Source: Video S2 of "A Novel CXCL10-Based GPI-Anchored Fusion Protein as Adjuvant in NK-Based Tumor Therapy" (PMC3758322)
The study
The authors built fusion proteins with a chemokine head (CXCL10, the ligand of the receptor CXCR3), a mucin stalk from CX3CL1 and a GPI anchor meant to insert into cell membranes. They test how these proteins affect lymphocytes, including NK cells.

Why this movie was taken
It belongs to the laminar flow assays. A layer of resting primary human microvascular endothelial cells in a channel slide was treated with purified CXCL10-mucin-GPI (1 h in the main-text assay). Human YT cells (a CXCR3+ NK cell line) were then perfused over it at 1 dyn/cm2, at 37°C, on an inverted microscope with a video camera. No fluorescent marker is described for this assay. One panel shows a small section of the endothelium; the file opens with a text card. Playback is 16x fast motion. No clock or scale bar is visible in the frames supplied, and the flow direction is not stated. The paper scores any attached cell by whether it moves more than one cell diameter in 30 s.

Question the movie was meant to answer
How do the perfused cells behave at the treated endothelium under flow, and does each cell's behaviour change over time?

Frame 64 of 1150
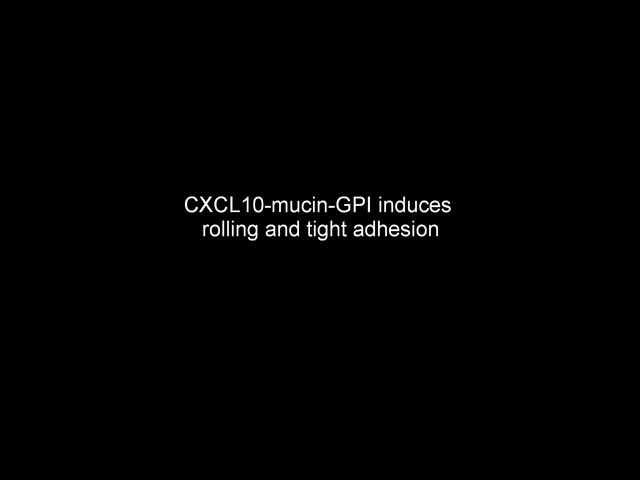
The system is a blood vessel wall reduced to two cell types: a monolayer of resting human microvascular endothelial cells and YT cells, an NK line carrying CXCR3, pushed across it at 1 dyn/cm2, a gentle shear like that in small venules. In inflamed vessels, selectins on activated endothelium typically catch leukocytes with fast-breaking bonds so they roll. Chemokines held on the endothelial surface then signal through G-protein-coupled receptors, integrins shift to high affinity, and the cells arrest. Resting endothelium displays few of these cues, so passing cells should mostly be swept on.

Here the endothelium has been given CXCL10-mucin-GPI. Its GPI anchor is meant to insert into the endothelial membrane, and its stiff, glycosylated stalk should hold the CXCL10 head out into the flow, where CXCR3 can reach it. In CX3CL1 itself, the chemokine-on-a-stalk design can capture cells directly. The experiment asks whether YT cells now slow, roll or stop, and whether one cell passes from one state to another.

No cell is visible yet. The title card states the authors' conclusion, "rolling and tight adhesion", which remains a claim to test against individual cells; without an untreated layer alongside, this movie alone cannot assign the cause.

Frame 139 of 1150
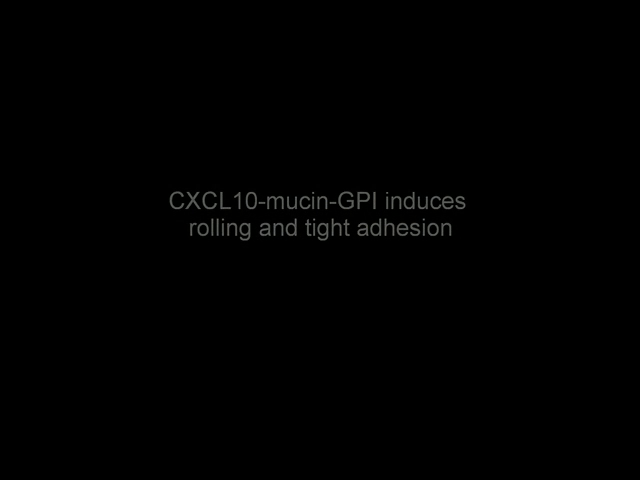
No cell has appeared yet: the title card only fades, so nothing can be said so far about how the YT cells or the endothelium behave.

The forces do set what to expect. At 1 dyn/cm2, an untethered cell skimming the endothelium should travel at several hundred micrometres per second, by a rough estimate. In 16x playback it would cross a small section almost instantly, or be missed. Any YT cell that can be followed from frame to frame is therefore probably being held back by bonds to the endothelium. Slow forward movement would fit bonds breaking at the cell's rear as new ones form at its front. Staying in place would mean the bonds together resist the drag, whether through CXCR3 gripping tethered CXCL10 directly or through integrins activated by CXCR3 signalling. Motion alone will not separate those two.

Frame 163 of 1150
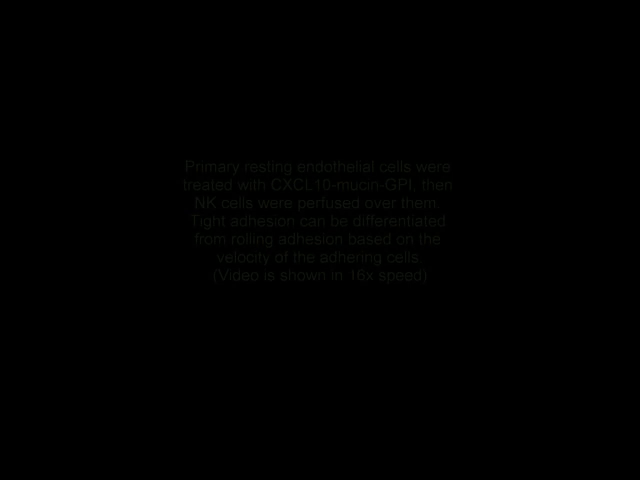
No cell is on view yet, but a second text card gives the order of events: the endothelium received CXCL10-mucin-GPI first and the NK cells came afterwards. The YT cells should therefore meet the chemokine mainly on the endothelial surface, provided unbound protein was washed away, which the card does not say.

The card separates rolling from tight adhesion by velocity, which reports how the balance between drag and bond turnover comes out, not which molecules hold the cell. With a YT cell perhaps 10-15 µm across, the paper's limit of one diameter in 30 s is only about 0.3-0.5 µm/s, passed in roughly 2 s of this playback. Selectin-mediated rolling is usually much faster, at several micrometres per second or more. "Rolling" here could thus include slow sliding or stop-and-go slipping, and "tight" could include a cell that creeps slightly.

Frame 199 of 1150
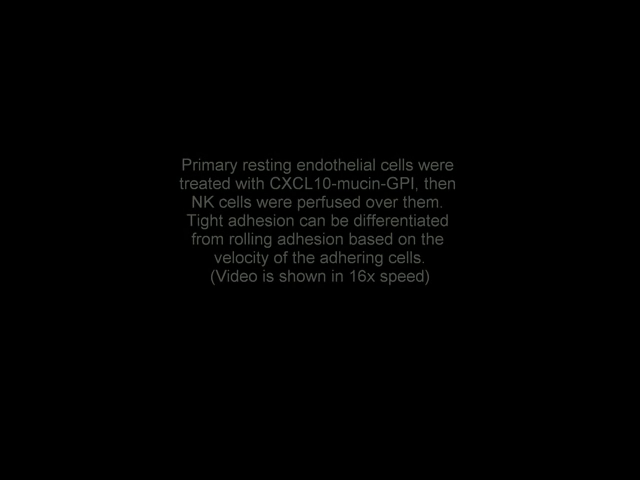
Neither the YT cells nor the endothelium can be seen yet. The same text card has only become easier to read, so this interval says nothing about whether any cell is caught or held.

The card calls all the cells to be classified "adhering", so its velocity criterion sorts cells that the endothelium has already caught. It does not measure how many YT cells pass without binding, and capture efficiency will be hard to judge from this movie. The better test is to follow single cells. In other leukocytes, chemokine on the endothelial surface can activate integrins in under a second, so a YT cell that slows and then stops would fit signalling-induced arrest. Gradual build-up of CXCR3–CXCL10 bonds could look the same.

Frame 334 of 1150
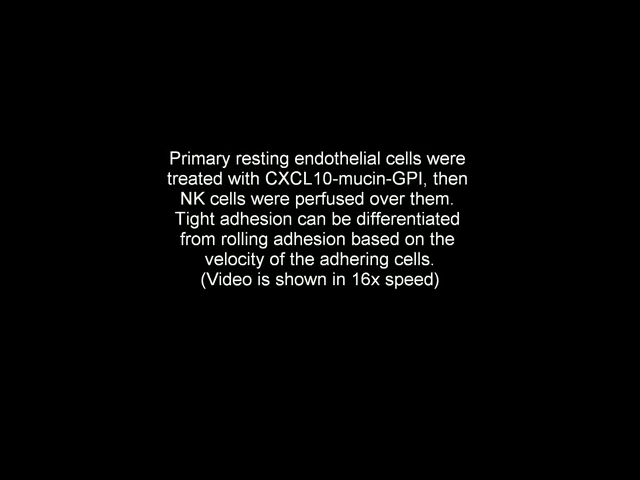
The YT cells and the endothelium are still out of view. The same text card has simply reached full brightness and stayed up, so this interval shows no capture, rolling or arrest, and the earlier expectations remain untested.

One mechanical point is worth holding in mind for the cells to come. At 1 dyn/cm2, drag on a YT cell resting on the endothelium should be roughly 100 pN, by a rough estimate for a cell of about 12 µm. A GPI anchor sits only in the outer leaflet of the endothelial membrane and has no direct link to the cytoskeleton, so a pulled CXCL10-mucin-GPI molecule could drift within the membrane or be dragged out of it. If so, a YT cell could creep forward without any CXCR3–CXCL10 bond breaking. A firm stop would probably need many such bonds sharing the load, or integrins bound to cytoskeleton-linked endothelial ligands.

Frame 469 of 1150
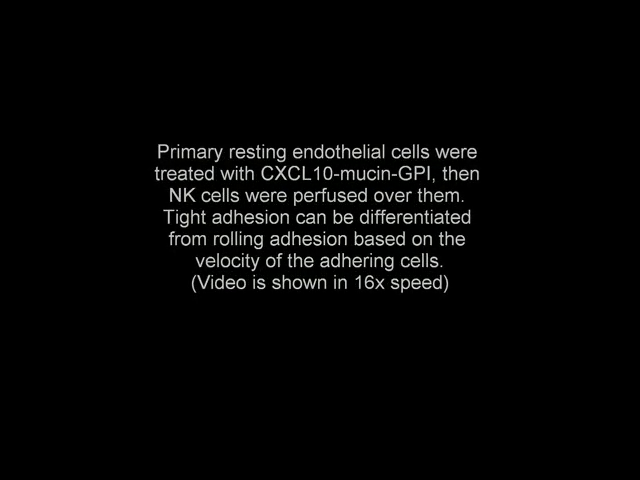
The YT cells and the endothelium remain unseen. The card stays up and only begins to fade at the end of the interval, so there is still no evidence of capture, rolling or arrest.

When cells do appear, a change in one cell's behaviour could run in either direction. In other work, CXCR3 can be internalised after ligand binding, an effect emphasised for its highest-affinity ligand, CXCL11 [PMC7274023]; CXCL10 may do this more weakly. If YT cells are held mainly by CXCR3 gripping tethered CXCL10, any such loss could loosen them with time, although an anchored ligand may resist being internalised. If CXCR3 signalling instead recruits integrins, a slow cell should be more likely to stop and stay stopped. Patchy insertion of CXCL10-mucin-GPI is a third possibility: successive cells would then probably slow or stop at the same places on the endothelium.

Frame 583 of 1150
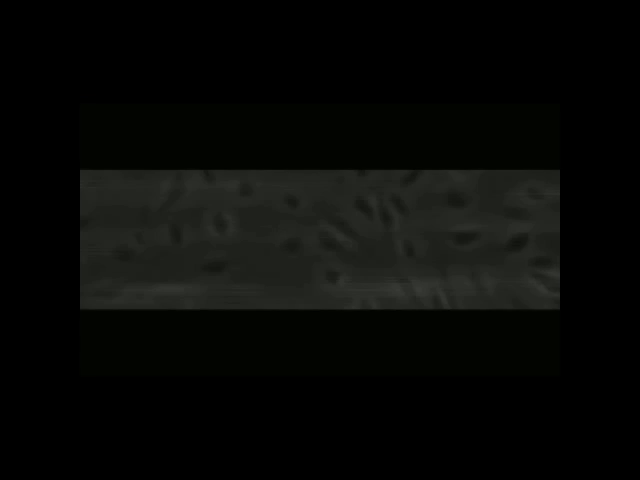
The endothelium comes into view for the first time, as a layer of flat, spread cells. The scattered dark ovals, a few tens in this section, are probably the thick nuclear regions of endothelial cells, and the slanted ridges beside some of them are probably their elongated bodies or borders. The contrast is label-free, so CXCL10-mucin-GPI itself cannot be seen and its insertion remains assumed. The ovals point in varied directions, which fits cells grown without sustained strong flow: in other endothelia, alignment usually takes many hours at roughly ten times this shear.

No YT cell can be identified with confidence. An attached one should stand up as a round, bright-edged body; one oval has a pale rim, but an endothelial cell could look the same. Faint lengthwise streaks might be cells swept past, but compression in this still-dim picture could also produce them. The test comes next: endothelial features should stay put, so any body that shifts or newly appears against them is probably a YT cell.

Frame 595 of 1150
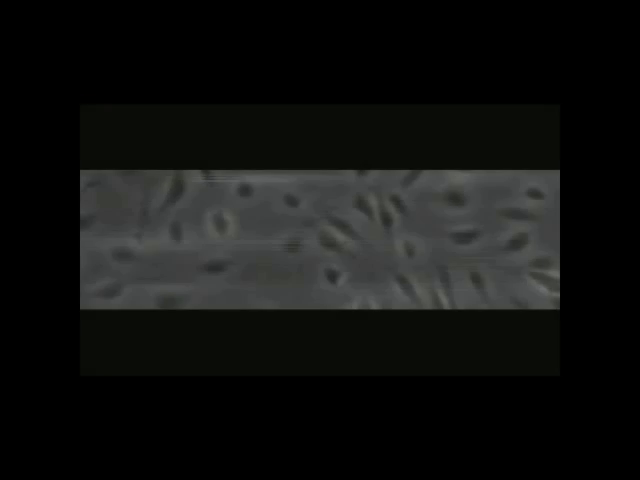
YT cells are probably now streaming over the endothelium without being caught. Pale streaks, all running along the length of the section, cross the layer in a different lane each time and leave no body behind. That fits untethered cells moving too fast to be resolved, at the speeds expected under this shear, so the earlier suspicion that the streaks were compression now looks less likely, although video processing probably exaggerates them. The flow therefore runs along the section, but its sense cannot be read.

The dark ovals and slanted ridges hold their places as the picture brightens in the fade-in, which supports reading them as endothelial cells. The pale-rimmed oval also stays put, but this interval probably covers under 10 s of real time, too short to tell an endothelial cell from a firmly held YT cell.

No capture, rolling or fresh arrest is visible. Most passing cells probably form too few bonds, or pass too high above the surface, to be held.

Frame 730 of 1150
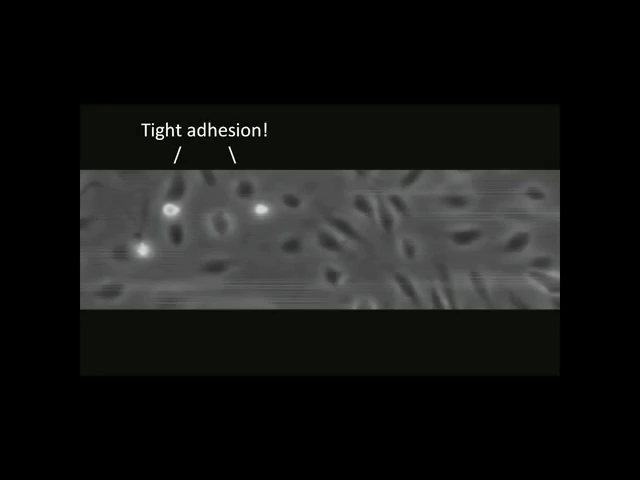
The endothelium catches three YT cells out of fast motion, and each passes within seconds to creep or near-standstill. The first comes into view already slowed to about 20 µm/s (assuming 12 µm cells and 30 frames per second), brakes roughly tenfold within about 6 s, then creeps at nearly two diameters per 30 s, still "rolling" by the paper's rule. The lower cell crosses half the section at some 70 µm/s, nearly halts for about 3 s, slips about four diameters, then holds to within half a diameter. The right-hand cell leaps about nine diameters, pauses for about a second, leaps again, and brakes within 1-2 s.

Leap-and-pause motion fits early tethers that fail before enough bonds share the drag. Chemokines can switch the integrin LFA-1 within a second of contact [PMC3392659], so integrin recruitment would be fast enough, but a ligand-rich patch or gathering CXCR3-CXCL10 bonds could look the same.

Other cells are not kept: two are each seen only for a moment near the downstream edge, probably brief tethers, and another rolls through along the border of the section. Every resolved movement has the same sense, which gives the flow direction. The two later captures are candidates for tight adhesion; the first is not yet. Beside these YT cells, the flat, unmoving pale-rimmed oval now looks endothelial.

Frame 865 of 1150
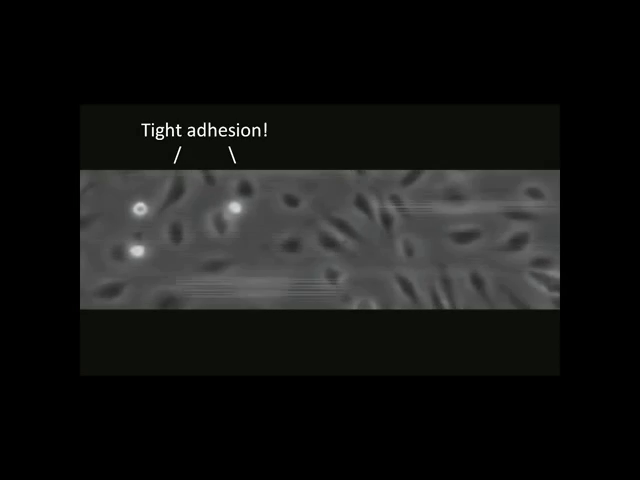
The three YT cells stay bound, but their grips now diverge. The first caught cell, ring-like in outline, changes state: it covers about 1.4 diameters in the first third of the interval, then brakes to less than one diameter over the other two thirds, slowing all the while. Assuming 25-30 frames per second, it passes from "rolling" to "tight" under the paper's rule. The lower cell creeps less than half a diameter, mostly early, and nearly stops. The right-hand cell slips about 1.8 diameters in uneven steps, near the rule's limit; my calling it a tight-adhesion candidate looks premature.

Progressive braking under constant flow fits accumulating bonds, through CXCR3-CXCL10 or recruited integrins. Slipping probably reflects too few load-bearing bonds, or GPI anchors drifting in the membrane. An upstream taper on the two upper cells, fading as they round up, could be a stretched membrane tether or motion smear.

None detaches or flattens, so firm holding has not visibly progressed to spreading. Streaks still pass without new capture, so binding remains selective.

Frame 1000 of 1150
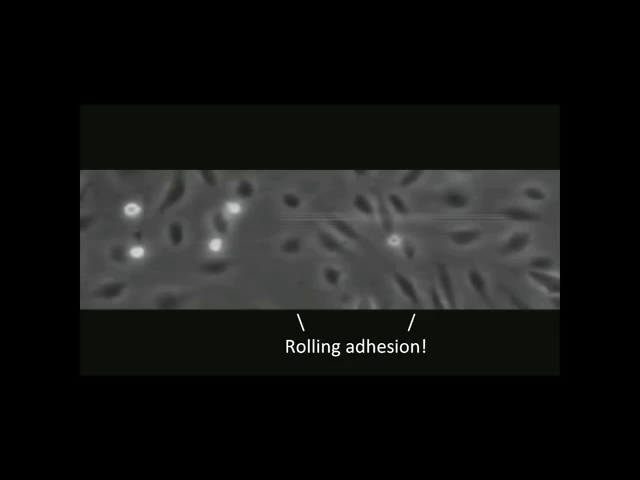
The endothelium is now holding YT cells in two distinct regimes at once. One newcomer covers about twelve diameters in roughly 17 s, slowing to about 3 µm/s midway and then running faster, at an average near 9 µm/s (assuming a 12 µm cell and 30 frames per second). It then clears the last five diameters to the downstream edge within about a second, so it probably let go. Two more cells enter upstream and roll in at about 15 µm/s. The brighter one leaps some ten diameters in about 2 s; then both brake to 3-4 µm/s within about a second of each other, well apart on the layer. Each may have gained bonds, but a shared dip in flow could also slow two distant cells together. Rotation itself is not resolved.

Meanwhile the three earlier cells hold. The right-hand one, which had been slipping, stops early in the interval; the first creeps only about half a diameter overall, within the "tight" limit. Sustained holding fits accumulated CXCR3-CXCL10 bonds or recruited integrins.

None of the three rollers reaches firm arrest here, so braking does not always lead to holding; differences in receptor number or patchy ligand remain possible.

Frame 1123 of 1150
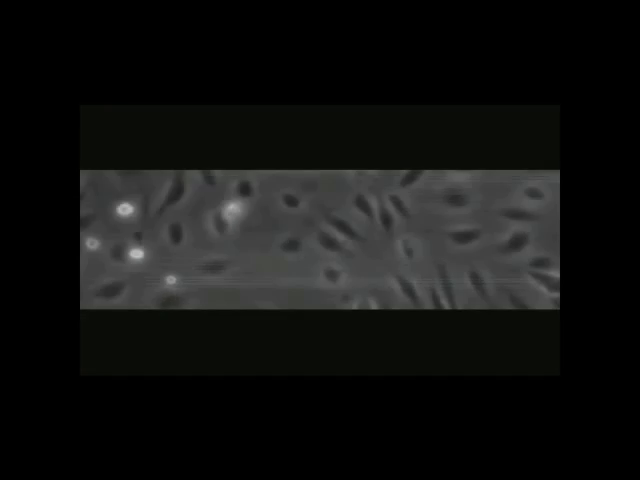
The YT cells keep up two kinds of adhesion, rolling and near-arrest, and one cell passes from rolling to holding. A smaller newcomer appears abruptly, probably arriving too fast to be seen, and covers five to six of its own diameters in about 13 s, slowing smoothly from about 8 µm/s. It then slips less than half a diameter in the last 20 s or so, crossing the paper's limit. Such a smooth glide to rest fits bonds adding up faster than they break.

Two rollers travel the same lane. One leaves the section, while the other covers roughly 20 diameters, at about 3-4 µm/s on average under the earlier assumptions. That stop-and-go pace fits few bonds, breaking and reforming at random. Each appears to touch the lower stationary cell in passing, and neither stops nor dislodges it, so that cell's grip withstands more than the flow alone. The first two caught cells barely creep.

The right-hand upper cell stays put while its compact bright body becomes broader and dimmer, though its neighbours stay compact. It is probably flattening, which would favour integrin-linked spreading over CXCR3-CXCL10 grip alone, though a local focus shift or blebbing remains possible. If so, my earlier view that holding had not progressed to spreading needs revising.

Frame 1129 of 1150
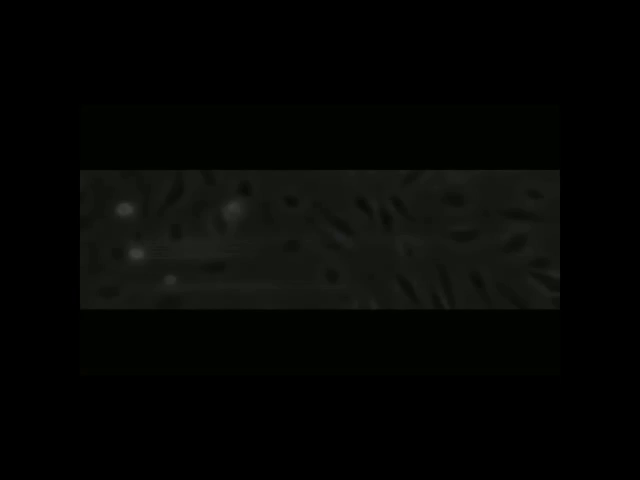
The endothelium keeps its grip on four YT cells while a fifth rolls on and leaves the section. The roller, already about three diameters past the lower held cell, moves most of a diameter in about a second to the downstream edge and is gone. That is at least 8 µm/s (assuming 12 µm cells and 30 frames per second), about twice its earlier average and within its usual stop-and-go range, so it needs no special release.

The four held cells do not measurably move, but this covers only about 3-4 s of real time, too short to apply the 30 s rule. Their dimming is the video fade, so it says nothing about flattening, which stays unresolved for the broad upper cell.

Overall, YT cells that came in fast went through slipping to near-arrest under flow, while other rollers passed on without stopping. Accumulating CXCR3-CXCL10 bonds and integrin recruitment both remain possible. The paper's companion movie makes the treatment a likelier cause: endothelium given soluble recombinant CXCL10 shows no newly held cells after 5 min, while endothelium given CXCL10-mucin-GPI collects dozens. That comparison does not show that the CXCL10 head, rather than the mucin-GPI part, does the holding.

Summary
The endothelium, meant to display CXCL10 on GPI-anchored stalks, acts as a brake on YT cells under flow; bond turnover sets the balance against drag. After the text cards, only endothelium is identifiable at frame 583, and streaks at 595 are probably YT cells passing uncaught. Between 617 and 730 three cells are caught out of fast motion (about 20 to over 70 µm/s, assuming 12 µm cells and 30 frames per second) and brake within seconds, two of them through clear leaps and pauses. The lower cell holds from about 690. The first keeps creeping and meets the "tight" limit only by 865, and the right-hand cell slips until about 865 and then stops. Other cells roll through (693-713, 907-939, 967-1125) at several to tens of micrometres per second. A smaller cell, first seen at 1027, rolls, slows smoothly and holds by about 1080. The four held cells stay to the end. Streaks continue, so capture is selective.

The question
The movie answers it fairly directly. Perfused cells pass uncaught, tether for a moment, roll through, or roll and then hold. Behaviour changes within single cells: three cells go from fast motion to slow creep or holding by 730, and the small one by about 1080. Rolling-to-arrest is therefore shown, though two of the cells creep or slip for one to two minutes before meeting the 30 s rule. Not every cell converts: four followed rollers leave the section, two of them after braking together near 987, when a brief flow change cannot be excluded. No held cell is seen to detach. The authors' "Tight adhesion!" label points to the two upper cells, and both bear it out by about 870. In the companion movie, soluble CXCL10 leaves no newly held cells after 5 min while CXCL10-mucin-GPI gives dozens, which supports the membrane-anchored protein as the cause. Neither movie identifies the holding molecules or includes a mucin-GPI-only layer.

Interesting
1. Several cells first brake or pause within one band about four to five diameters wide, level with or just upstream of the pale-rimmed endothelial cell, and all four held cells end in the downstream third. Patchy protein insertion, local endothelial differences, or the contact time needed to build bonds could cause this. Confidence is low to moderate with so few cells. Image labelled CXCL10-mucin-GPI, map braking points across many fields, then reverse the flow.

2. Cells roll and slip before holding, whereas native CX3CL1 captures without rolling, using a transmembrane domain that clusters it and a cytosolic tail that links to the cytoskeleton [PMC4265755]. A GPI anchor has neither, so single, drifting anchors may explain the slip; this is a guess. Compare CXCL10-mucin with the CX3CL1 transmembrane domain against the GPI form at matched density. Blocking integrins or CXCR3 signalling (pertussis toxin) should spare direct CXCR3 grip but prevent integrin-dependent stopping.

3. The right-hand upper cell broadens by about a quarter and dims from about 990 to 1060, a while after it stops, while its neighbours stay compact. This could be spreading, an early step toward crawling, or blebbing or a local focus shift. Confidence is moderate for the change and low for its cause. Record longer with interference reflection or membrane and actin labels, with and without integrin blockade.

